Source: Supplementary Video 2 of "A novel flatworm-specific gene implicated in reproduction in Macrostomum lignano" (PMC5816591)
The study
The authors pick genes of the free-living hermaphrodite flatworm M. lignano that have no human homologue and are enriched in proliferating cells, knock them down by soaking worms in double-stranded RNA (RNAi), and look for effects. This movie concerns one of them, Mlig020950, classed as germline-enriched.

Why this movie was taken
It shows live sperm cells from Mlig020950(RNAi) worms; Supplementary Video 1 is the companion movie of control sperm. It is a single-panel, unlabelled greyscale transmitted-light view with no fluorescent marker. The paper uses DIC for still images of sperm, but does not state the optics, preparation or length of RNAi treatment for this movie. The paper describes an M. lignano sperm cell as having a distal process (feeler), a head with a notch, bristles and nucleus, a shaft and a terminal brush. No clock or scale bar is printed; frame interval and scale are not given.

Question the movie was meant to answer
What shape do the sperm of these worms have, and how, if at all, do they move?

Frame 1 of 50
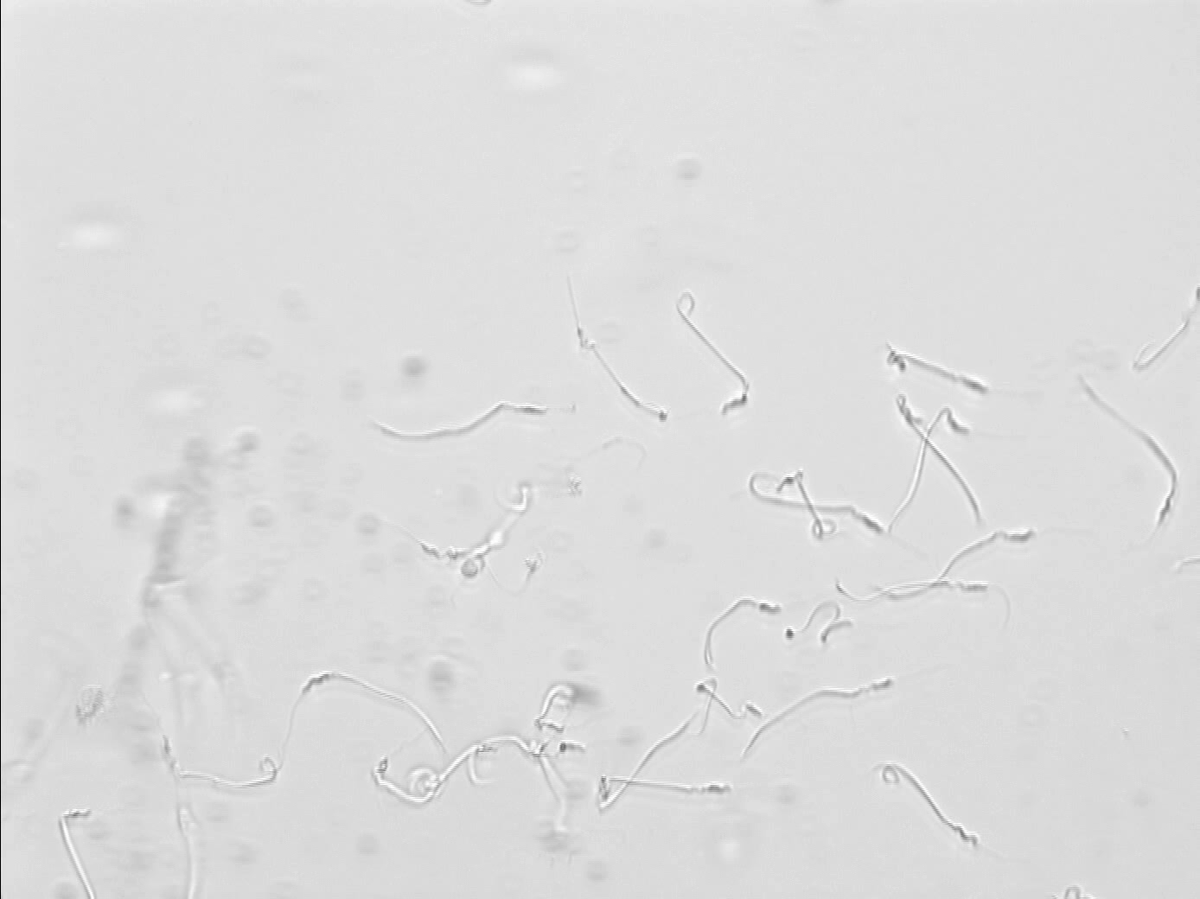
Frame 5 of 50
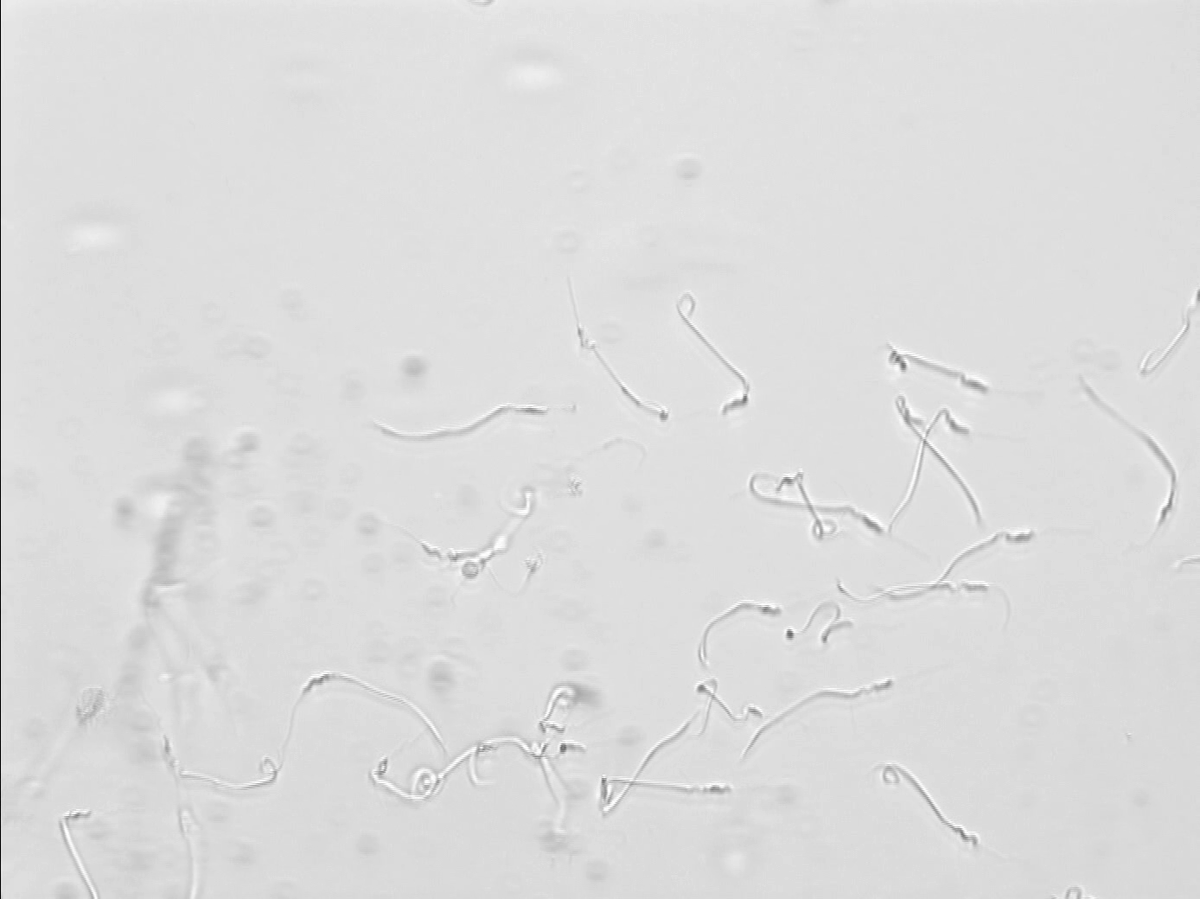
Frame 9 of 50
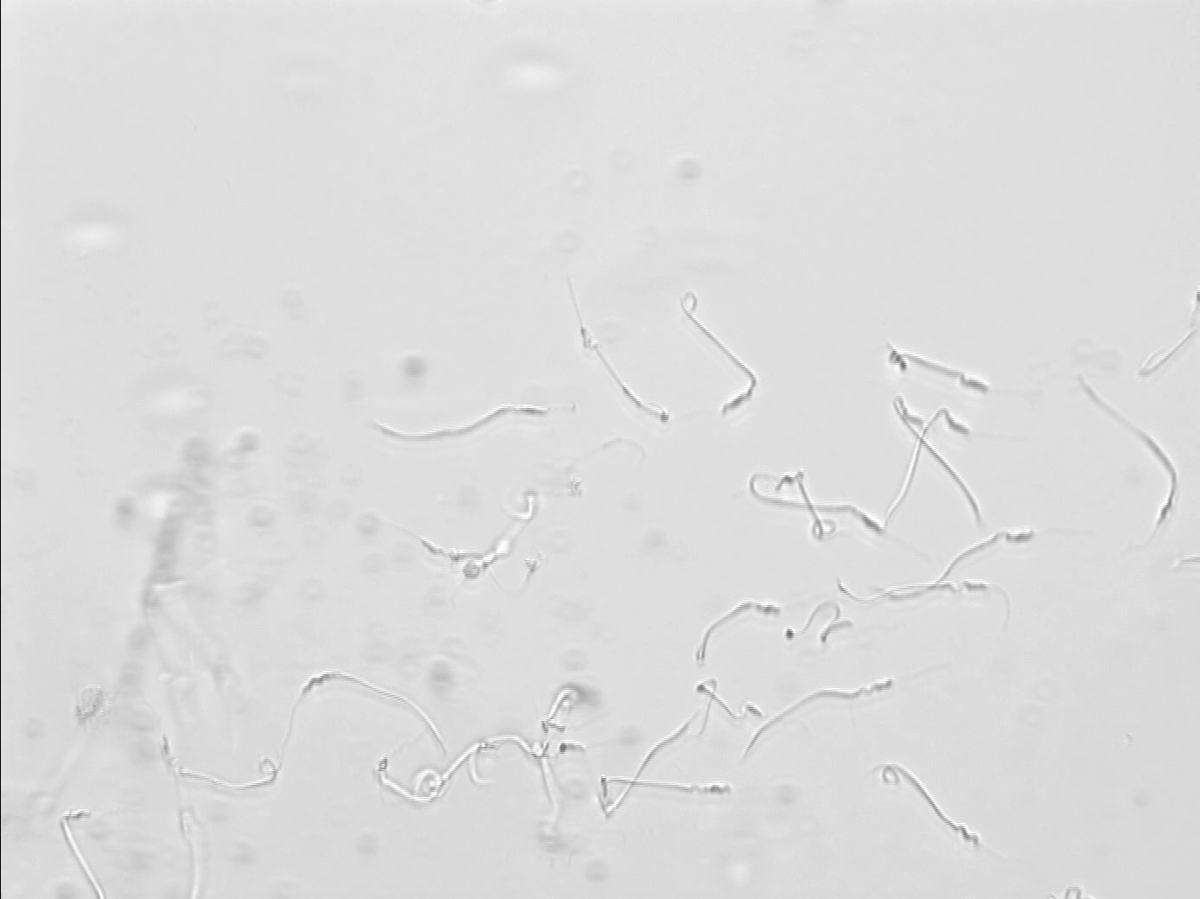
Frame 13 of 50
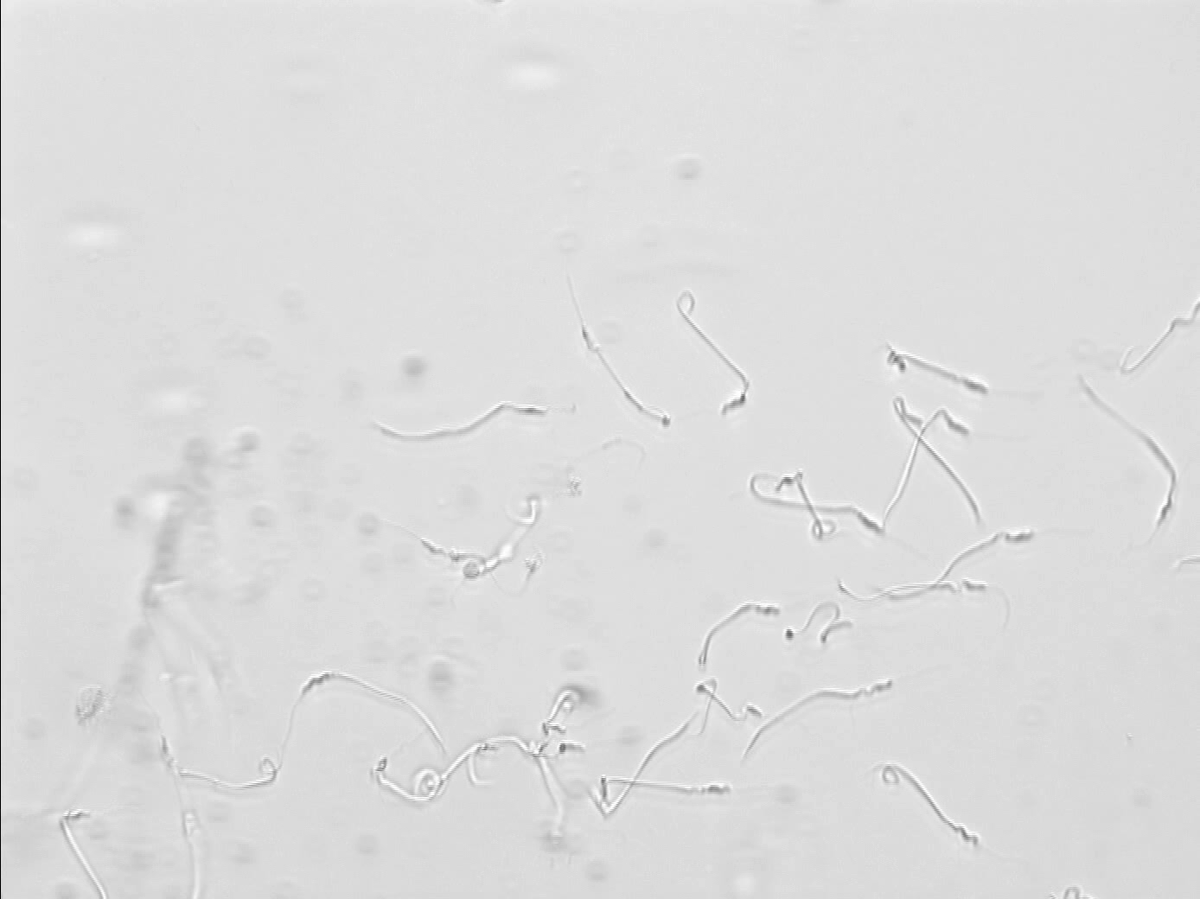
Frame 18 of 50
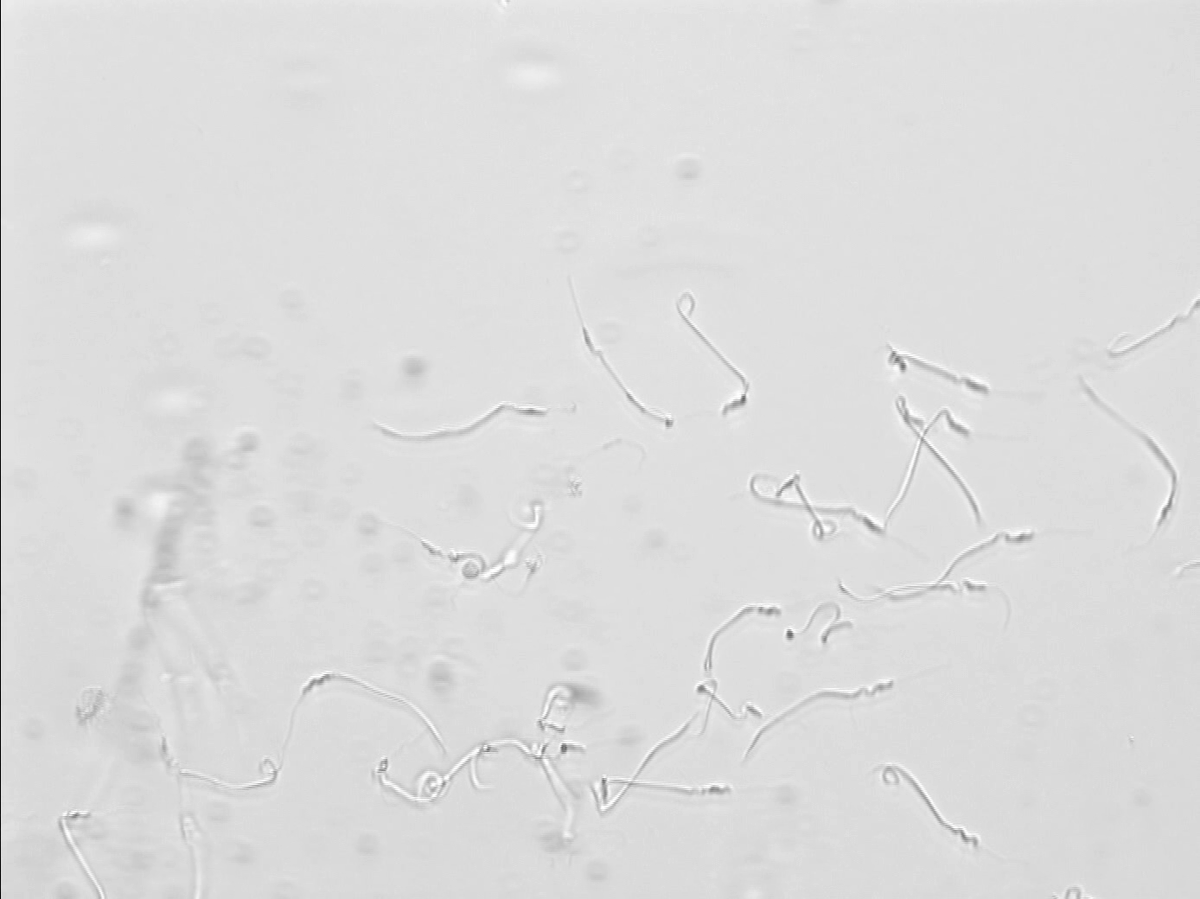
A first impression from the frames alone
Residual motility appears as a single hinge at the junction between smooth portion and dense segment, not as a travelling wave. Seen: in several separate cells the changing angle lies at or near the junction with the dense segment. In the far-edge cell the kink opens and re-forms in frames 36-41 and 43-48 while the shaft angle barely changes. The smooth portion otherwise behaves as a stiff rod or fixed hook. Earlier notes record that control sperm carry several alternating bends in the comparable portion. Inference: force generation, or the lack of stiffness, may survive only near the junction while spread of bends along the cortical microtubules is lost. That would separate bend initiation from bend propagation in a sperm without a free flagellum.

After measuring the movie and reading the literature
Stiff mutant sperm twitch near the head
In 4 of 12 knockdown flatworm sperm examined (2 measured, 2 by eye) the remaining movement sits mainly at the kinked neck behind the head, while the 2 control sperm that could be traced send bends down their shafts.

What could not be tested comes first. The mechanism, spared bend initiation with lost propagation, needs measurements of force, stiffness and microtubules, and control sperm scattered like the knockdown sperm. None exists here, and there is one movie per condition.

A normal Macrostomum sperm has a feeler, a head, a notch with bristles, and a long shaft ending in a brush. By shape, the 'dense segment' is the head, the smooth part the shaft and the junction the notch region.

Of 12 knockdown cells examined, 4 move mainly at that junction: 2 by measurement, 2 by eye. One flexes mainly far down the shaft, 5 show nothing clear of tracing noise, and 2 could not be traced. In the edge cell, curvature SD is about 0.02 along the shaft and 0.07-0.09 in the neck. In the looped cell the neck ranges over 50 degrees and a shaft stretch over 5. Drift is only 2 px and twitches are not simultaneous, so this is not a stage artefact.

Two parts of the description fail. The edge cell often has two opposite bends, not a single hinge. And its rod swings through nearly 90 degrees over the movie, although less in the windows cited.

Whether bends travel was tested by shifting curvature patterns between frames. Two of two traced control cells show travel of about 10 px in four frames, though each has a stretch where it is slower or the trace is poor. The test still works in a window as short as the neck and with 3 px of jitter, in 200 of 200 runs. In the edge cell, frames 28-50, the neck bends change nearly in place, with modest correlation; earlier frames are too fast to judge. So absence of travel rests on one knockdown cell and half a movie.

The paper already reports the rigid shaft, the contorted notch and the twitching, against undulating control shafts (Figs 1 and 2). It does not say where the twitching sits, or plot motion. What is left as new is that location, in 4 of 12 cells, and the travel measurement.

The simplest account is that the published stiff shaft leaves motion visible mainly at the flexible neck. Preserved initiation with failed propagation fits equally well but is unproven, and a passive neck moved by the head or feeler, or effects of sticking, remain possible; some stuck control filaments barely move. I score it as a modest refinement of a known defect.

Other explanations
(1) Bend initiation spared at the notch, propagation lost: about 22%. FOR: control cell 1 bends move from head side to brush and appear to enter about 35-50 px behind the head tip; edge cell neck bends wax and wane in place. AGAINST: a stiff shaft with a compliant neck predicts the same; no test of force, and nothing on cortical microtubules.
(2) Passive hinge moved by head, feeler or adhesion: about 25%. FOR: the edge rod swings by nearly 90 deg almost as a unit. AGAINST: twitches are not synchronous between cells, so not bulk flow alone; the motor site is unknown.
(3) Short travelling wave inside the notch region: about 15%. FOR: two opposite bends; edge frames 1-27 are too fast for the sampling. AGAINST: in frames 28-50 the shift is 0-2 px at low r, whereas the same window length, and jitter of 3 px, does not hide control travel.
(4) Preparation difference as sole cause: about 15%. FOR: knockdown cells are scattered and apparently stuck, control cells are in clumps; some stuck control filaments scarcely move. AGAINST: the paper shows rigid knockdown shafts against curved control shafts in parallel SEM preparations. A matched scattered control does not exist here.
(5) Image artefact: under 5% for the edge and loop cells.

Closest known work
Nearest: PMC5816591 (source, opened): same rigid shaft, notch contortion and twitching, and control undulation. Left as new: only the siting of the twitch at the notch region in 4 of 12 cells, and the bend-travel measurements (1 knockdown cell, 2 control cells). PMC2795745 (melav2 RNAi, passages read): posterior sperm parts fail while feeler and bristles form; differs in being failed elongation, with no sperm kinematics in the passages read. PMC9740662 (Mlig-SKP1 RNAi, passages read): sphere-like aberrant sperm compared with Mlig-sperm1; no motion in the passages read. PMC4749303 (bull sperm, not opened, abstract opening only): microtubule sliding and bend formation; conceptual parallel only. Searches found no kinematic study of Macrostomum sperm.

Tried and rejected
Early edge-cell traces jumped between hook tip and hook bend; their apparent band drift was discarded for a shaft-line anchor. Cells J and M and the bar cell shaft are tracing failures; bar, chain, long and D neck angles are within step noise. Control cell 1: frames 20 and 37 (start jumps to a particle) and 42-45 (path jumps to a neighbour) are faulty; window 20-36 is slower (6 px at lag 4). Control cell 2 has faulty traces in some of frames 20-38. Tests that cannot be run here: force or stiffness, tubulin and DNA position, scattered control sperm, true speed (no time or length unit).

